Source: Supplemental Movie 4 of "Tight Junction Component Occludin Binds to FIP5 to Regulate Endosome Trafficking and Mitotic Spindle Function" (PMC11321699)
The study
The authors ask what Occludin (gene Ocln) does in the mouse mammary epithelium. For the cell-level work they used CRISPR-Cas9 to make a clone of HC11 cells, a mouse mammary epithelial line, without Ocln function, and filmed chromosomes and spindle microtubules in living cells.

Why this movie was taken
It belongs to a set of time-lapse recordings of single control and Ocln-null HC11 cells. From the file order and the text this one is most likely an Ocln-null cell; the caption gives only the movie number. Green should be H2B-eGFP (chromosomes) and red the live tubulin probe SPY650-tubulin (microtubules), over a grey image that appears to be transmitted light; the colours are inferred from the methods. Single panel. The printed clock runs from 00:00:00 to 02:20:00, read as h:min:s, with about 21 distinct frames, so roughly 7 min apart. Time zero is arbitrary. No scale bar is seen in the frames supplied.

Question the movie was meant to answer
How do the chromosomes, the microtubules and the cell's shape change over time in a cell without Occludin?

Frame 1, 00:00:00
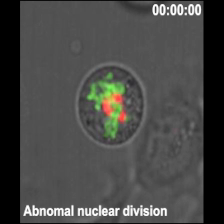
This mammary epithelial cell, probably lacking Occludin, is already in mitosis, with condensed chromosomes (H2B-eGFP) and a spindle (SPY650-tubulin) that does not look bipolar. Normally, two centrosomes organise two spindle poles, and microtubules from opposite poles capture sister kinetochores and balance each chromosome at the cell equator. The spindle checkpoint delays anaphase until kinetochores are attached; the sisters then separate and a cleavage furrow forms midway between the poles. Occludin is best known at tight junctions, but other work has also placed it at centrosomes, so its loss could plausibly disturb the poles. The movie tests whether chromosomes, microtubules and cell shape still follow the normal sequence, and its printed label already calls the division abnormal.

The cell has rounded up, as mitotic cells do when cortical tension and internal pressure rise, and its smooth outline shows no furrow. Tubulin is concentrated in three compact masses close together near the cell centre, suggesting a multipolar or poorly separated spindle. The chromosomes form no single plate: a broad, ragged mass lies on one side of these foci, an arm extends past them, and small clumps sit apart. A prometaphase cell still congressing its chromosomes, or a tilted spindle, could look partly similar, and one frame cannot show how long this state has lasted.

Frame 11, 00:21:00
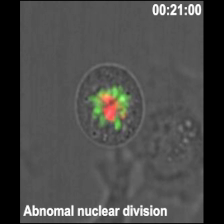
The spindle is pulling its scattered chromosomes inward without aligning them on a plate. By 7 min the two larger tubulin foci have drawn together into one two-lobed body, while the third is reduced to a faint spot at its edge. Outlying chromosome clumps and the long arm then retract, so that by 14 min H2B marks a rosette around the tubulin, more compact still at 21 min. Dynein and kinetochore microtubules probably draw chromosomes toward the poles, while chromokinesins push their arms outward. With poles this close together, those forces would leave chromosomes in a ring.

This favours poorly separated poles over widely spread ones, and the small tubulin focus among the chromosomes at 21 min keeps an extra pole possible. However, normal prometaphase chromosomes can also ring a young spindle, and a bipolar spindle seen nearly end-on would look similar. The cell stays round and unfurrowed, with no separating chromosome sets, consistent with a checkpoint still delaying anaphase.

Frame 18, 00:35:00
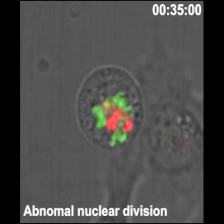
The spindle is opening into several tubulin foci, and the chromosomes are splitting into separate groups around them. By 28 min the compact tubulin body has resolved into a large central focus with smaller ones on opposite sides, and the H2B rosette has broken into two arcs and an isolated clump. By 35 min two strong foci are joined by a tubulin bridge, a third is faint among chromosomes, and H2B forms three blocks with clear gaps.

This shifts the balance from merely unseparated poles toward a multipolar spindle, and makes an end-on bipolar one less likely. With three or more poles, chromosomes can be captured between different pole pairs, which would gather them into several partial plates. Extra centrosomes or fragmented poles could both cause this; without a centrosome marker, the foci cannot be counted as poles.

The whole apparatus has also moved off centre, perhaps through uneven cortical pulling on astral microtubules. The cell remains round and unfurrowed, and the groups do not show paired, poleward-moving sisters, so anaphase is not established.

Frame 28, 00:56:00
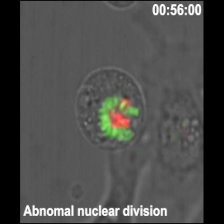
The spindle has not kept its several foci apart: it collapses toward a single pole, then partly reopens. By 42 min the tubulin is mostly one compact body, and the three chromosome blocks have merged into a horseshoe with arms pointing outward, like a monopolar spindle whose chromokinesins push arms away from the pole. A second focus emerges by 49 min, with chromosomes on both sides of the tubulin. By 56 min that focus is smaller and overlaps H2B, the main body is less compact, and most chromosomes form a C-shaped crescent open toward the neighbouring cell.

The 35 min blocks were therefore not stable partial plates, and their merging argues against anaphase then. Dynein and kinesin-14 may be clustering extra poles, or weak Eg5-type outward sliding may fail to hold two poles apart; a spindle tumbling through the focal plane could add to the changes. The round, unfurrowed cell has now spent at least 56 min in mitosis, probably checkpoint-delayed by poorly attached kinetochores.

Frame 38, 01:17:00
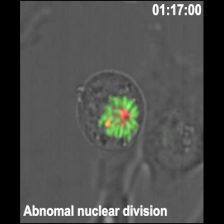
The chromosomes close from a crescent into a complete radial rosette around the spindle, with no sign of separating sets. By 63 min H2B has spread into the open side of the crescent, and by 70 min rod-like chromosomes radiate from a weak tubulin centre. Kinetochore microtubules and dynein could hold centromeres inward around a single pole while chromokinesins push the arms out. However, a metaphase plate seen down its axis would also form a complete rosette with a dim hub, because both poles would lie above and below the focal plane; tubulin signal in focus is only about half that at 56 min. The clear individual rods fit strong condensation, which is known to increase during long mitotic delay.

At 77 min the tubulin is again uneven, with a strong focus toward the neighbouring cell and a smaller one among chromosomes on the opposite side. This could be another attempt to separate poles, or the same spindle now tilted, since a bipolar spindle seen obliquely would give a ring with two offset foci. One focal plane cannot tell a monopolar rosette from a tilting plate.

The cell remains round and unfurrowed at 77 min, with only a small bleb-like bump on its free side, consistent with a continuing checkpoint delay.

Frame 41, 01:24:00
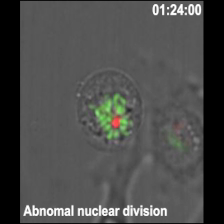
The spindle again shows only one strong pole-like centre, so the two offset foci at 77 min have not led to visible bipolar separation. Tubulin now forms a single bright, compact focus, nearer one edge of the chromosomes than their middle, and the small focus on the opposite side is gone. Inward clustering by dynein and kinesin-14, or weak Eg5-type sliding, could collapse the poles this way. However, the chromosome area in focus has fallen by about 40%, and H2B and tubulin have become clearer in the neighbouring cell, so a shift in focal plane may well have hidden a second pole.

The chromosomes have loosened from an even rosette into uneven clusters with gaps, one projecting away from the rest and others outlining a loop. Mouse chromosomes are telocentric, so rods around a pole probably point their centromeres inward; the loop could be splayed sister arms or touching neighbours. No two sets move apart, and the cell stays round and unfurrowed, consistent with checkpoint delay at 84 min. The bump on the free side has shrunk, so it was not the start of a furrow.

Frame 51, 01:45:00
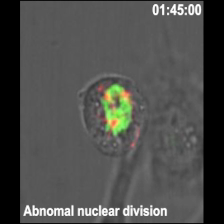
The spindle has opened into three pole-like foci, and the chromosomes have run together among them, so the cell is probably approaching mitotic exit from a tripolar state. At 91 min rods still radiate from a single tubulin focus. By 98 min a second strong focus lies at the chromosome edge facing the neighbouring cell, and a weaker third lies among chromosomes toward the free side. By 105 min the three are almost equally bright at the corners of a triangle, with fine tubulin bundles running inward from them and a thin strand near the cortex. The same three-cornered layout in two successive frames makes these likelier to be poles than passing fragments; the extra ones may have been out of focus at 84 and 91 min. Extra centrosomes or split poles could both supply a third pole.

The H2B clumps become one continuous, elongated mass with a gap between the foci, individual rods are lost, and the signal in focus nearly doubles. Chromosomes moving into the focal plane probably explain part of this; tight tripolar alignment, a failing anaphase, or checkpoint slippage with falling Cdk1 activity could explain the rest.

No furrow or separated sets are visible, though the free edge now carries a thin, uneven rim, perhaps early blebbing or respreading. Exit therefore still needs confirmation.

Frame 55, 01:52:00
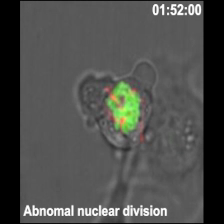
The cell appears to be leaving mitosis with its chromosomes still together, and its cortex has begun contracting violently. Within 7 min the round outline breaks up: a granular lobe bulges from the free side, a large clear bleb swells beside the neighbouring cell, and small blebs form elsewhere. As Cdk1 activity falls, Ect2 can activate RhoA and myosin; without an ordered midzone to focus them, contraction probably squeezes cytoplasm out wherever the cortex is weak. The notches beside the granular lobe could be furrow-like, but that lobe contains no visible H2B, so they are not dividing chromosome sets.

H2B remains one continuous mass with the same gap, making focal blur a weaker explanation for the lost rods. The three tubulin foci still mark the same corners, but total tubulin in focus has fallen by about 40%; the one toward the neighbouring cell has dimmed most, and a bar runs from the free-side focus into the H2B. The cortical strand has lengthened. The tripolar array is thus starting to come apart while its poles are still in place. The rim at 105 min was probably early blebbing. Death during mitosis could also cause blebbing, but the chromatin has not fragmented.

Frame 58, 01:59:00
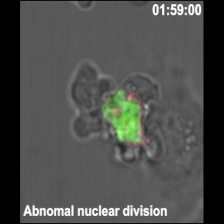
The cell's contraction has spread around most of its cortex, squeezing cytoplasm outward while the chromosomes stay together. The free-side lobe is now a cluster of rounded lobes, the clear bleb beside the neighbouring cell has become a broader protrusion containing granules, and new blebs crowd the opposite end. The lobes contain no visible H2B, so the constrictions at their bases are not dividing chromosome sets. RhoA-driven myosin probably acts without a spindle midzone to confine it to one equator.

H2B fills much of the narrowed cell body as one broader, angular mass, smoother than before but with a dim region and gap. All three pole-like tubulin foci have gone within 7 min: the bars within the H2B have faded to a trace, leaving a strand along its side facing the neighbouring cell. The H2B signal is nearly unchanged, so a loss of focus alone is an unlikely cause, and the spindle has probably been dismantled. This fits mitotic exit, by slippage or by a failed tripolar anaphase. Such widespread blebbing also deserves weight as possible early death, where caspase-activated ROCK1 drives contraction, but the chromatin has not visibly fragmented.

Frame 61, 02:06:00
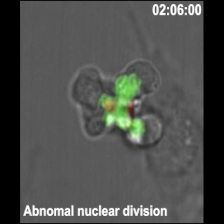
The chromatin is now spreading out of its single block in three directions, the first sign that it is being partitioned. Within 7 min the block of H2B becomes a large rounded lobe entering one neighbour-side protrusion, a narrower waist, a smaller piece entering the second protrusion, and a part reaching toward the free side. These parts are still connected, and no ordered sets were seen moving apart. Contraction may be squeezing unsegregated chromatin into the lobes, but the three directions recall the three pole-like foci of 98–112 min, so a late, disordered tripolar segregation that fell between frames is as plausible.

The cortex has simplified from many blebs into about four large lobes, as some blebs retract or merge. The constrictions at 119 min excluded chromatin, but those on the neighbour side now pinch it. Tubulin reappears as a short bar at the cleft between those two lobes and as a patch within H2B on the free side; the bar could be microtubules bundled by ingression, or a spindle remnant.

The pale patches over part of the chromatin are refractile areas in transmitted light rather than extra H2B, so they are not evidence for apoptotic condensation. Without a death or envelope marker, death is not excluded.

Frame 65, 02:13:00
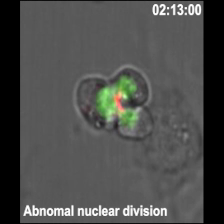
The cell's contraction is resolving from chaotic blebbing into what looks like three-way cytokinesis, with furrows partitioning chromatin that was never seen to segregate in anaphase. Within 7 min the two free-side lobes merge, leaving three large, smooth lobes, each now holding H2B: a broad mass in the free-side lobe and smaller ones in the two beside the neighbouring cell. Dimmer H2B still links them, so neither separation nor abscission is complete. Three chromatin masses in three lobes fit the three pole-like foci seen until 112 min, and make a tripolar exit more likely than simple slippage, which would leave one cell and one chromatin mass.

Tubulin has strengthened into a curved band where the lobes meet, along the deep neighbour-side cleft. Ingressing furrows probably gather leftover microtubules there, as in a midbody, and such bundles can in turn recruit centralspindlin and RhoA activators to focus contraction.

The edges of the H2B masses have softened, which could be decondensation after mitotic exit or a change of focus, as total H2B in focus is about a third lower. The calmer cortex and organised tubulin favour abnormal multipolar division over apoptosis, although later death remains possible.

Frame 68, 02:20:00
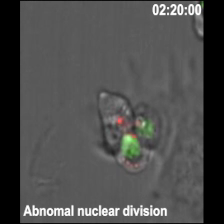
The cell has now apparently divided into three bodies, but how its chromatin was shared among them cannot be read from this plane. H2B forms one compact, smooth-edged mass in one body and a dimmer, patchy one beside it, with about a third of the compact mass's signal, and is not visible in the elongated third. Yet total H2B in focus is only about 28% of that 7 min earlier, so most of the chromatin has left the plane, and the third body may hold some of it. The compact mass looks more like a reforming nucleus than apoptotic fragments, and the third body's angular, pointed outline suggests early respreading.

The curved tubulin band has given way to small foci near the contacts, perhaps midbody remnants, while the focus within the third body could be a centrosome. Fine tubulin specks along the rim of the body with the compact mass may be cytoplasmic microtubules regrowing.

The surroundings also changed abruptly, so lobes cannot be matched confidently to bodies. Thin bridges may persist, and in cancer cells 40–67% of multipolar divisions fail to complete cytokinesis [PMC2719800], so abscission is not established. Aneuploidy is likely after a three-way division, but this single cell cannot show that Occludin loss caused it.

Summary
Normally, a bipolar spindle aligns the chromosomes, the checkpoint delays anaphase until kinetochores are attached, and the central spindle places one furrow between the separating sisters. This cell never visibly completed that sequence. From 0 to 98 min it stayed round with condensed chromosomes, while its tubulin shifted between one, two and several foci. Chromosomes formed a rosette (14–21 min), three blocks (35 min), a crescent (56 min) and a rosette again (63–77 min), but no plate seen side-on. This suggests unstable poles and a prolonged checkpoint delay, although tilting or focus could explain some changes, and the 70 min rosette could be a plate seen end-on. Between 98 and 112 min tubulin held three foci in a triangle, with the chromosomes merged among them by 105 min, the best evidence for a tripolar spindle. The cortex blebbed violently at 112–119 min, and the foci were gone by 119 min. Chromatin spread in three directions at 126 min, and at 133 min three lobes, each with H2B, met at a tubulin band. By 140 min three bodies were present, with H2B visible in only two.

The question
The movie answers the descriptive question partly. The chromosomes repeatedly regroup without a clear plate (0–98 min), become one mass (105–119 min) and are then partitioned into three linked masses (126–133 min) without visible ordered anaphase. The microtubules change from shifting foci to three foci (98–112 min), to faint remnants (119 min), then a band between lobes (133 min). The cell stays round for about 100 min, blebs (112–119 min) and ends as three bodies (140 min). A single focal plane and 7 min intervals could miss poles or a brief tripolar anaphase. Most H2B signal leaves focus at 140 min, so final inheritance is unknown. In the study's side-by-side movie, a labelled control cell took about 21 min, and a labelled Ocln-null cell about 27 min, from early spindle to bipolar anaphase; this cell spent about 100 min without one. One presumed Ocln-null cell cannot show that Occludin loss is the cause, especially as that other null cell divided in two; many cells and rescue are needed.

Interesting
1. The tubulin foci merge and reappear (35–56 and 77–98 min), then three persist (98–112 min). Extra poles may be clustered by motors and later escape; in cancer cells most multipolar spindles become bipolar before anaphase [PMC2719800], which this one apparently did not. Confidence is moderate that three poles existed at the end, low about the cause. Fast 3D imaging with centrin and pericentrin markers, plus HSET (kinesin-14) or Eg5 perturbation, would separate extra centrosomes, split poles and tilting.

2. Violent blebbing precedes the three-lobed stage (112–133 min), and tubulin is faintest between them. Contractility may start before microtubules can focus it. The order is clear, the mechanism uncertain. RhoA, anillin and cyclin B reporters, with a caspase sensor, would test this against early death.

3. One body shows a tubulin focus but no H2B (140 min). A centrosome could have been inherited without a nucleus, but all three lobes held H2B 7 min earlier. Confidence is low, because about 70% of the H2B signal is out of focus and bridges may persist. Full z-stacks with centrosome and membrane markers, followed for hours, would test inheritance, re-fusion and survival.

